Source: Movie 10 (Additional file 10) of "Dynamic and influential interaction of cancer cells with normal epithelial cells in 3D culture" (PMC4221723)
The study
The authors grow human breast cancer cells (MDA-MB-231) together with non-cancerous canine kidney epithelial cells (MDCK) inside a basement membrane gel (Geltrex), where MDCK cells form spheres with their basal side facing outwards, and film the two cell types over hours. They vary the ratio and density of the two.

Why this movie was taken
It is one of several co-culture examples, here a field with a relatively large, isolated mass of MDCK cells. MDA-MB-231 cells express GFP (green); MDCK cells express mCherry-CAAX, a membrane-targeted red marker. No drug is mentioned. The mixing ratio and exact culture day are not stated for this movie; cultures were generally grown 7-12 days. Single panel, both channels merged, from Z-stacks of 31 planes (1.94 µm steps, 58.2 µm total), apparently shown as a projection. The stated interval is 5 min, but the printed clock (h:min:s, 0:00:00 to 27:58:36) over 309 frames averages about 5.5 min per frame. Scale bar 50 µm.

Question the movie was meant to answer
How do the green and red cells behave relative to each other over about 28 h, and does the red mass change or stay the same?

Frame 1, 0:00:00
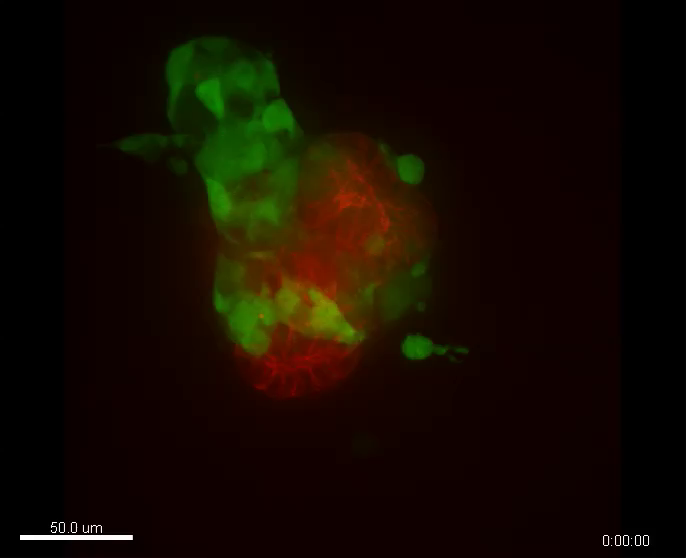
Two cell types with opposite social habits share a basement membrane gel. MDCK cells are epithelial: E-cadherin junctions hold them together, and in such gels they normally build polarized spheres with basal surfaces facing the matrix. MDA-MB-231 cells are mesenchymal-like breast cancer cells, known to have little E-cadherin, to adhere weakly to each other and to crawl through matrix. The movie asks whether the cancer cells migrate over, infiltrate or remodel the epithelial mass, and whether that mass holds its form.

At the start the two are already in intimate contact. The MDCK cells form a cohesive, lobed mass roughly 120 µm long, in which mCherry-CAAX outlines cell membranes; in the lower lobe these radiate inward from a smooth outer edge, as expected of wedge-shaped cells in an epithelial sphere, though no lumen can be resolved. GFP-expressing cancer cells crowd into a large group against one flank, and others lie across the waist between lobes. Because this appears to be a projection, overlapping signals cannot show whether those cells are inside the mass or on its surface. A few cancer cells sit apart: one is spindle-shaped, and another is rounded with a branched protrusion reaching into the gel, probably probing or pulling on matrix.

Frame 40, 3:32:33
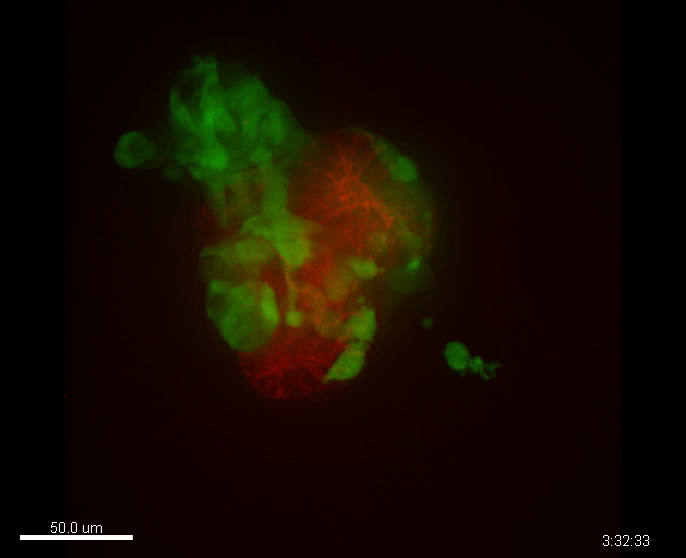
The cancer cells are streaming over a nearly stationary epithelium. Within about 3.5 h, cells at the base of the large MDA-MB-231 group stretch toward the waist between the MDCK lobes, thinning the group's neck, while waist cells shift and one elongates down the flank of the lower lobe. Cells keep changing shape and neighbours, which fits weak mutual adhesion and actin-driven crawling. On the upper lobe, a once-round cell flattens along the edge, suggesting that the sphere's basal, matrix-facing surface offers a foothold. Hugging the contours favours surface migration, though the projection cannot exclude infiltration at the waist.

Both MDCK lobes keep their outlines. Membranes in the upper lobe now converge visibly on its centre, as expected if apical ends meet there, so junctions probably hold.

Away from the mass, the cell with the branched protrusion travels about 18 µm outward, protrusion first. The spindle-shaped cell retracts and rounds up, either between migratory steps or before mitosis; no division is visible.

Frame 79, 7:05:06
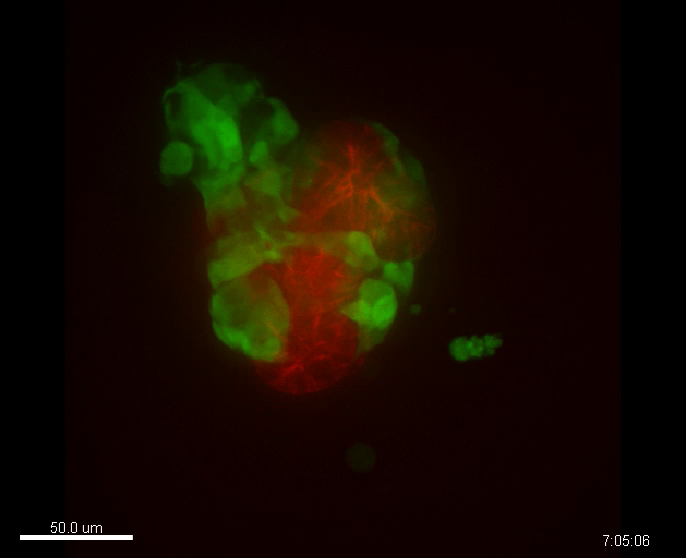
The cancer cells redistribute over the epithelium, uncovering the face of the lower MDCK lobe and gathering along its flanks and in the cleft between lobes. At about 4 h a thin MDA-MB-231 process spans this face; by 5–6 h the bridge is gone, and by 6.5 h cancer cells form an arch around the lobe. Where they withdraw, mCherry-CAAX shows no obvious gap, strengthening the case for surface crawling, though deeper infiltration remains possible. The cleft may favour them by offering adhesive contact on two sides.

Both MDCK lobes persist, and the upper lobe's converging membranes barely change, consistent with stable junctions.

On the lower lobe's flank, a ragged, extended cancer cell compacts by 6.5 h, then shows a pointed protrusion; division is unclear. The formerly spindle-shaped cell stays round without visibly dividing and moves roughly 19 µm back to the large group, actively or pulled by neighbours. The isolated cell barely travels, and its beaded process means blebbing or cell death should be considered alongside the probing I suggested earlier.

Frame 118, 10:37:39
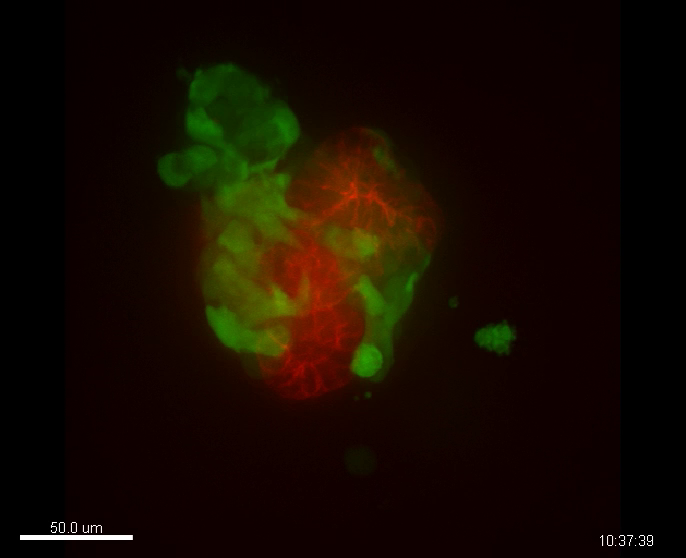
The cancer cells turn back over the lower MDCK lobe, so their earlier withdrawal was only a phase of ongoing crawling. The arch through the cleft breaks by about 7.6 h and is rebuilt by 8.9 h. Cells on the lobe's outer flank spread into a broad sheet by 9.5 h and send a thin process across its face, which retracts by 10.6 h as the sheet separates into elongated cells. Such brief contacts fit weak mutual adhesion.

On the opposite flank, a strongly GFP-positive cancer cell rounds up at about 9.4 h, and by 10 h a second, dimmer rounded body sits beside it. They are more likely two overlapping neighbours than daughters: the dimmer cell already lies against the brighter one by 9.2 h, before the rounding, and daughters should share their GFP about equally. By 10.6 h the brighter cell is still round and its neighbour elongated.

The MDCK mass keeps its length and lobes, and the upper lobe's converging membranes persist.

The isolated cell becomes compact and knobbly, favouring blebbing or death over probing; it ends about 10 µm farther from the mass, in the same direction as a nearby fragment, so its movement may be passive.

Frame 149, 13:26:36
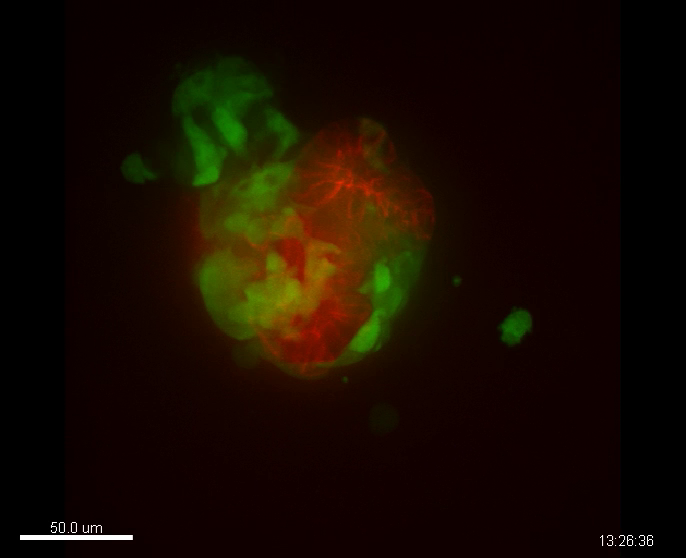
The cancer cells converge on the face of the MDCK mass, turning brief crossings into more extensive cover while the large MDA-MB-231 group loosens. By 11.5 h an arch re-forms through the cleft and another cell bridges the face below it, nearly ringing a patch of epithelium. The arch then breaks up, and from 12.5 h irregular, branched cells gather over that patch, probably crawling along one another as well as along the MDCK surface. The projection still cannot show whether any have entered.

On the lower flank, the dimmer of the two neighbours stretches from 10.8 h along the rim and beneath the lower tip. The brighter one stays round until about 11.2 h, then elongates along the flank by 11.7 h without splitting, so its roughly two hours of rounding were reversible and need not have been mitosis.

By 13.4 h the large group contains separate, elongated cells, and a peripheral cell detaches, moving outward about 10 µm in the last half hour, consistent with weak mutual adhesion.

The upper MDCK lobe keeps its converging membranes. The lower tip moves inward by about 9 µm, more than the upper edge does, which could reflect rotation or mild compaction. The isolated cell remains compact and knobbly, yet it ends another 10 µm from the mass and about 8 µm beyond the fragment's movement. Passive drift alone therefore explains it less well, although no crawling protrusion is visible.

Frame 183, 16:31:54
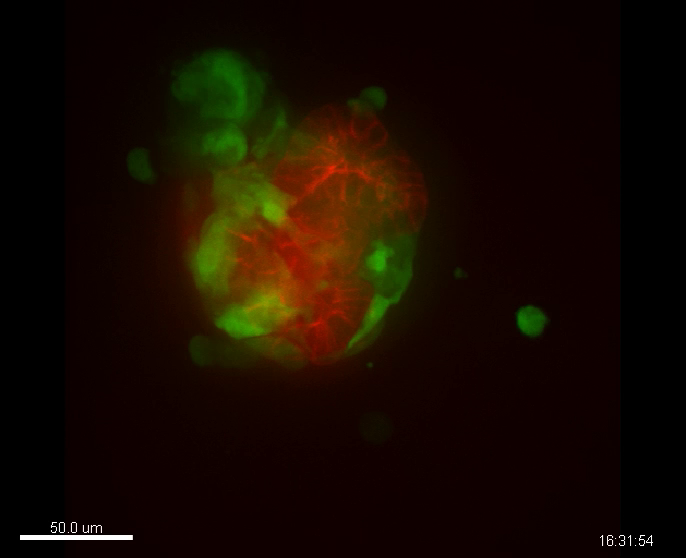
The cancer cells clear much of the central epithelial face again, so the heavier cover was temporary. At about 14 h one still stretches a thin process across to the opposite flank, but this link is gone by 14.5 h. By 16 h MDA-MB-231 cells ring a patch beside the cleft, then leave a crescent around its outer side. Within this patch, mCherry-CAAX reveals radiating membranes, probably another MDCK lobule that stayed organized beneath the traffic. This favours surface crawling, though local infiltration remains possible.

The upper and lower lobes keep their converging membranes, but they shift relative to each other. Both move about 5–7 µm in a common direction, and sideways they separate by roughly 6 µm in opposite directions, so that the lower lobe comes to lie more directly beneath the upper one. Shared drift cannot produce this; the mass is rotating, or its lobes are sliding or bending at the waist.

A flattened cell on the upper lobe rounds up and bulges outward, as if loosening its hold. The large group packs together again, while its detached neighbour stays nearby. The isolated cell, still ragged at 16 h and another 9 µm from the mass, becomes smooth and round by 16.5 h while retaining GFP; reversible blebbing now seems likelier than lysis, but its fate is unresolved.

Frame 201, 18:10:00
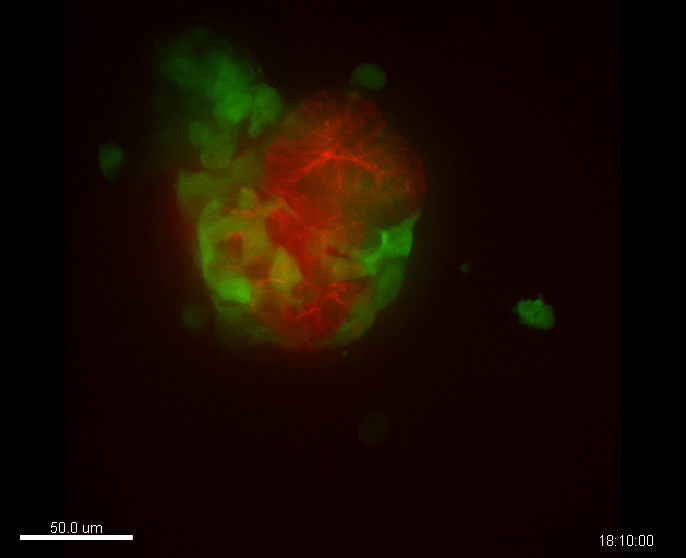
The cancer cells spread back over the MDCK lobule beside the cleft, so its exposure was another passing phase. From about 17.3 h, MDA-MB-231 cells in the crescent extend inward, and by 18.2 h they form a lacy cover with small epithelial windows. The pointed cell at the cleft retracts its body and leaves a thin process, as a crawling cell might when contact holds its trailing end. On the opposite flank, a slender edge-hugging cell and a compact neighbour give way to broader, branched cells reaching over the face. Interleaved GFP and mCherry-CAAX could mean local infiltration, but stacked layers would look the same.

The MDCK mass keeps its length and radiating membranes while shifting about 7 µm, so junctions probably hold under this traffic.

The large group loosens again, and its detached neighbour moves about 8 µm farther from the mass after allowing for that shift. The isolated cell turns ragged again from 16.8 h yet keeps its GFP, supporting reversible blebbing with an intact membrane rather than lysis.

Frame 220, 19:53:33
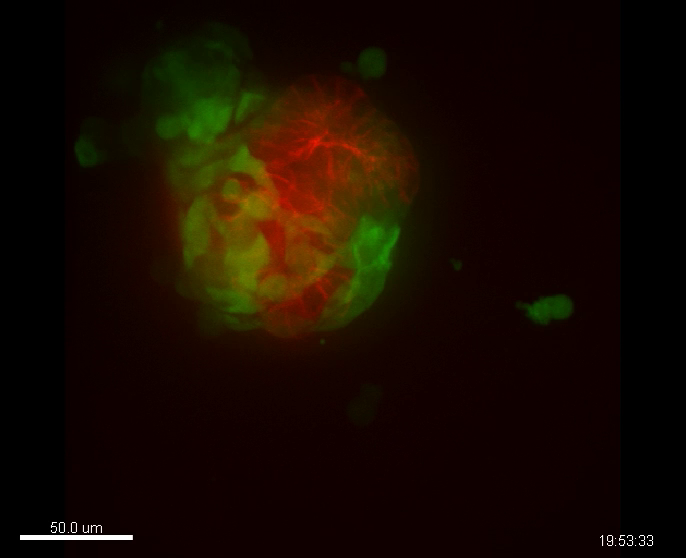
The cancer cells keep trading places over the MDCK lobule, and their cover thickens from lace toward a patchy sheet. One cell reaches from the lobule onto the lower lobe, where by 19.1 h it is a rounded body whose thin process meets the opposite flank; this link is gone by 19.3 h. From then on another pushes a broadening, pointed front along the border with the upper lobe, which suggests the cleft still guides crawling. On the opposite flank, an angular cell or cells compact into a lumpy form with bright GFP spots by 19.6 h, then spread again with net-like edges, probably ruffles or folds.

The cell that had bulged from the upper lobe now lets go of it. From about 18.5 h it draws out into a large and a small body joined by a neck, and the small one narrows toward a stalk by 19.9 h. This looks more like one cell pulling in a trailing lobe than a division, which would leave two similar daughters.

The MDCK mass keeps its size and converging membranes while drifting another 7 µm, so I see no sign that this traffic breaks its junctions.

The isolated cell elongates outward into a smooth front bulge with a knobbly rear, while the nearby fragment shifts the opposite way. That further weakens the passive-movement reading and suggests bleb-driven motility, though division remains possible. The large group's detached neighbour gains about 6 µm beyond the drift.

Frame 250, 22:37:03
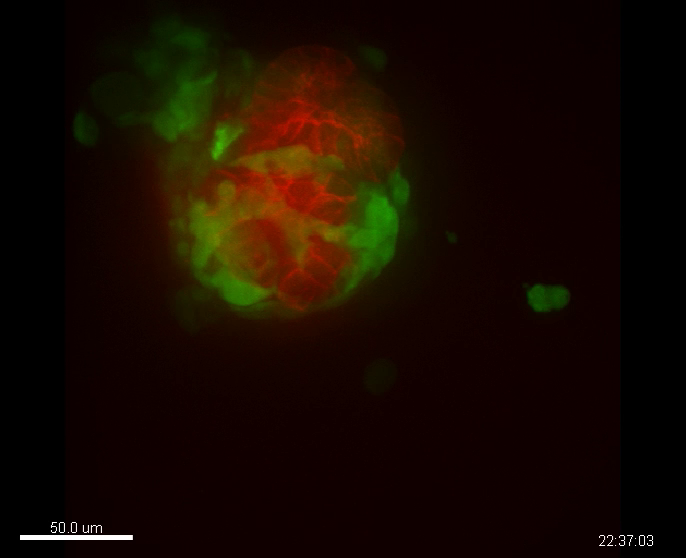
The cancer cells turn the patchy sheet back into bands, with one cell crawling along the cleft between MDCK lobes. Its front stays near the border until about 21.7 h, then by 22.2 h it spreads across as a flat spindle roughly 45 µm long. Near its rear, an oval neighbour shrinks from 22.1 h into a bright compact body, so it is contracting or beginning to die. Below it, other MDA-MB-231 cells bridge the face while uncovering the lobule, where mCherry-CAAX shows a rounded, intact-looking patch. This again favours traffic over the surface, though local infiltration remains unresolved.

At the exposed lower tip, one MDCK cell rounds up within about 10 min from 22.4 h into a sphere 15 µm across, outlined by an even membrane ring. Mitotic rounding is the likeliest cause, since MDCK cells push against their neighbours to round for division (PMC4696517), but chromosomes are unlabelled.

On the opposite flank, cells stretch toward the upper lobe. A rounded cell enters view just outside them at 20.9 h, then dims and blurs from 22.1 h, so it probably left the imaged depth rather than rejoining them.

The MDCK mass keeps its length and converging membranes. It shifts about 10 µm, the fragment 13 µm and the isolated cell only 5 µm, so uniform gel drift does not fit; the lower tip also moves further beneath the upper lobe. The isolated cell changes between two- and three-lobed shapes without further outward travel, weakening my bleb-driven motility reading; division remains unresolved.

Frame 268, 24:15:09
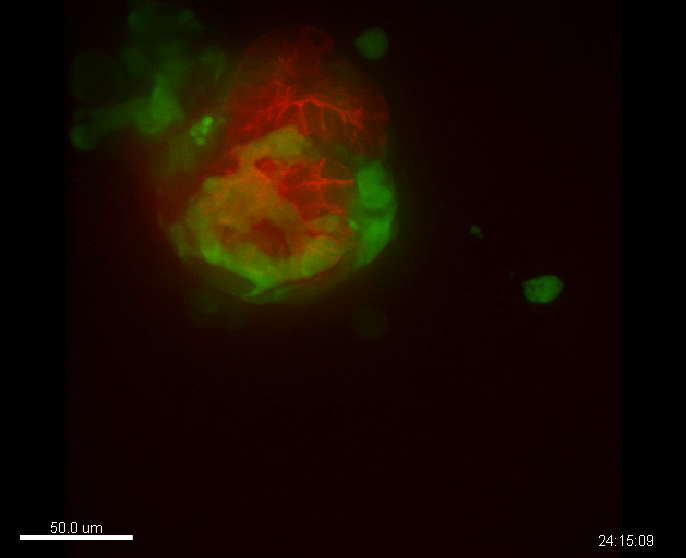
The cancer cells close back over the lower epithelial face, so the lobule's exposure was again temporary. The rounded MDCK patch narrows to a slit by 23.2 h. MDA-MB-231 cells then spread across the lower tip, and by 24 h they form a ring around a small mCherry-CAAX window. The spindle in the cleft shortens into a broad pad that meets this sheet by 24.3 h. Beside it, radiating MDCK membranes stay exposed, so the cover is local; surface spreading still seems likelier than infiltration.

The rounded MDCK cell at the lower tip keeps its spherical outline until about 22.9 h, roughly half an hour in all, and by 23.1 h a wedge-shaped cell fills its place. That brief course fits mitosis, but no dividing wall is clear.

On the opposite flank, cells withdraw their bridge and compact into two smooth bodies by 23.4 h, perhaps a division but equally two contracting neighbours. The bright body near the cleft thins, then becomes a cluster of spots, suggesting blebbing or fragmentation.

The rounded cell beside the upper lobe, which lies close to its edge and faint at 22.6 h, moves outward again from 23.3 h, while a stretched cell reconnects the large group with its detached neighbour. A faint round cell approaches the lower tip by about 15 µm beyond the drift, crawling or carried by gel. The MDCK mass stays about 110 µm long, with its lower tip now almost directly beneath the upper lobe, and the isolated cell smooths to an oval.

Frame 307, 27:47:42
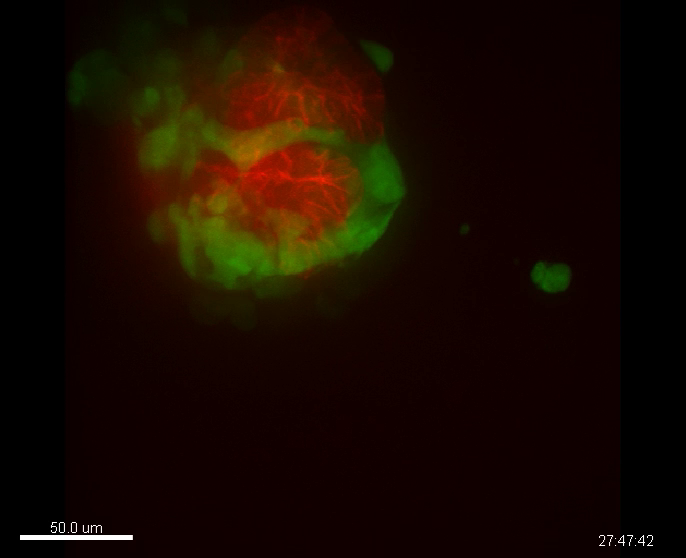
The cancer cells pull back from the central epithelial face once more and end up nearly encircling it. By about 25.4 h the sheet parts from the cell in the cleft, then withdraws to the lower rim, closing its small window. The cleft cell, joined to the large group, extends as a club from about 25.6 h. By 27.2 h its tip is thin, and by 27.8 h it meets cells on the opposite flank, where the two smooth bodies have flattened into an angular sheet. Rebuilding the arch at this border supports guidance by the cleft.

The uncovered MDCK lobule undergoes an abrupt change of its own. A straight, bright membrane at its outer end bows from 26 h and closes into a complete ring 15 µm across, which lasts to 26.3 h. In the next frame, about 5 min later, the ring is gone and several narrower membranes fan from the seam inside the same smooth outline. A mitotic cell that rounds and divides would fit, but a fluid-filled space that swells and empties could look the same, because neither chromosomes nor apical surfaces are labelled. The fan then persists beside an intact-looking edge, so the epithelium remodels inside while staying cohesive. Local infiltration remains unresolved.

The separated cell beside the upper lobe becomes wedge-shaped against its edge, apparently reattaching. The bright spotted body becomes a ring of clumps, shrinks and is gone by 25.9 h, probably a dying cell, though it could have left the imaged depth. The isolated cell alternates between lobed and round, so division remains unproven.

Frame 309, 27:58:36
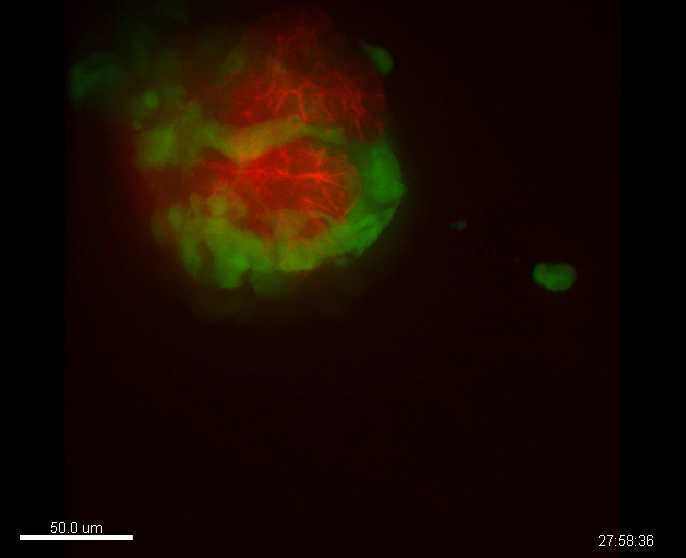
The MDA-MB-231 cells hold their near-ring around the lower MDCK lobule while adjusting only their edges, as expected for about 11 min of crawling that took hours to rearrange the cover. The cell in the cleft stays stretched between the large group and the opposite flank, so its contact lasts through this interval. At the lower rim, a bright cell and its fainter neighbour draw slightly apart and leave a notch, probably a local edge retraction.

The MDCK membranes keep their seam and fan, with no visible breach beside the cancer cells. The epithelium therefore ends organized and similar in size, though the projection still leaves local infiltration open.

The wedge-shaped cell remains on the upper lobe's edge. In the isolated cell, the cleft between lobes becomes shallower as the body smooths into an oval, favouring shape changes in one cell over a completed division, though two overlapping daughters remain possible.

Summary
MDCK junctions probably hold the epithelial mass together, while weakly adhesive MDA-MB-231 cells crawl around it and exchange contacts. At the start, cancer cells lie across the waist and form a large group on one flank. They stream along the contours by 3.5 h, uncover the lower lobe by 7 h and cross it again by 10.6 h. Cover then increases by 13.4 h, recedes by 16.5 h, returns as a lacy layer at 18.2 h, opens into bands at 22.6 h and closes locally at 24.3 h. By 27.8 h the cells nearly encircle the lower lobule, with one stretched along the cleft.

The large group repeatedly loosens, and some cells detach and reconnect, though late on it partly leaves the field. One cancer cell near the cleft compacts, fragments and disappears between 22 and 26 h, probably dying. Beneath this traffic, the mass stays about 110–120 µm long and cohesive, but its lobes realign: the lower tip starts about 25 µm to one side of the upper end and finishes within 4 µm of it. Two MDCK cells or compartments also round up briefly, at 22.4–22.9 h and 26.0–26.3 h. No division is proven in either cell type.

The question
Partly answered. The cancer cells are the more mobile partner: they repeatedly spread over, withdraw from and encircle the epithelium. The MDCK mass is neither invaded visibly nor broken up, and it keeps its length, but it does change. It moves roughly 50 µm through the field, its lobes swing into line and its membrane pattern is locally remodelled. The 0:00, 10:37, 18:10, 22:37 and 27:58 frames show this contrast. Intact-looking membranes after cover withdraws favour surface migration. However, the projection cannot separate cells above the mass from cells inside it, so infiltration is unresolved. With no MDCK-only or cancer-only control here, the movie cannot show whether either cell type changes the other's behaviour.

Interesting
1. MDA-MB-231 cells repeatedly form an arch along the cleft (6.5, 8.9, 11.5 and 27.8 h). The cleft may guide crawling through its shape or local matrix. I am confident of the recurrence, less so of guidance. Tracking cells in 3D on grooved and smooth surfaces, with laminin stained, would test this.

2. The MDCK lobes realign by more than 20 µm, mostly after 7 h, while the fragment and isolated cell follow different paths from the mass. Uniform gel drift therefore cannot explain all the movement. Cancer-cell traction, MDCK motility, rotation or uneven gel deformation could contribute. I am confident of the realignment and unsure of its cause. Embedded beads, MDCK-only controls and selective ablation of cancer cells would separate these.

3. In the MDCK lobule, a membrane ring 15 µm across forms at about 26 h and is replaced within one 5-min interval by a fan of membranes; a similar rounding at the lower tip lasts about half an hour. Mitotic rounding, known to push MDCK neighbours aside (PMC4696517), is my first guess, and a swelling and emptying cavity is the alternative. I am confident of the shape changes, not of the cause. A chromosome marker and an apical marker would decide.

4. The isolated cell alternates between ragged, lobed and smooth forms for hours while retaining GFP, and its distance from the centre of the mass grows from about 56 to 127 µm. Reversible blebbing seems likelier than lysis, and slow bleb-assisted movement is possible: in dense collagen, MDA-MB-231 cells become rounder with bleb-like protrusions and migrate more persistently (PMC11327030). Stress, stalled division and uneven gel movement remain possible. My confidence is moderate. Chromosome, actin and viability markers, plus myosin or ROCK inhibition, would test this.

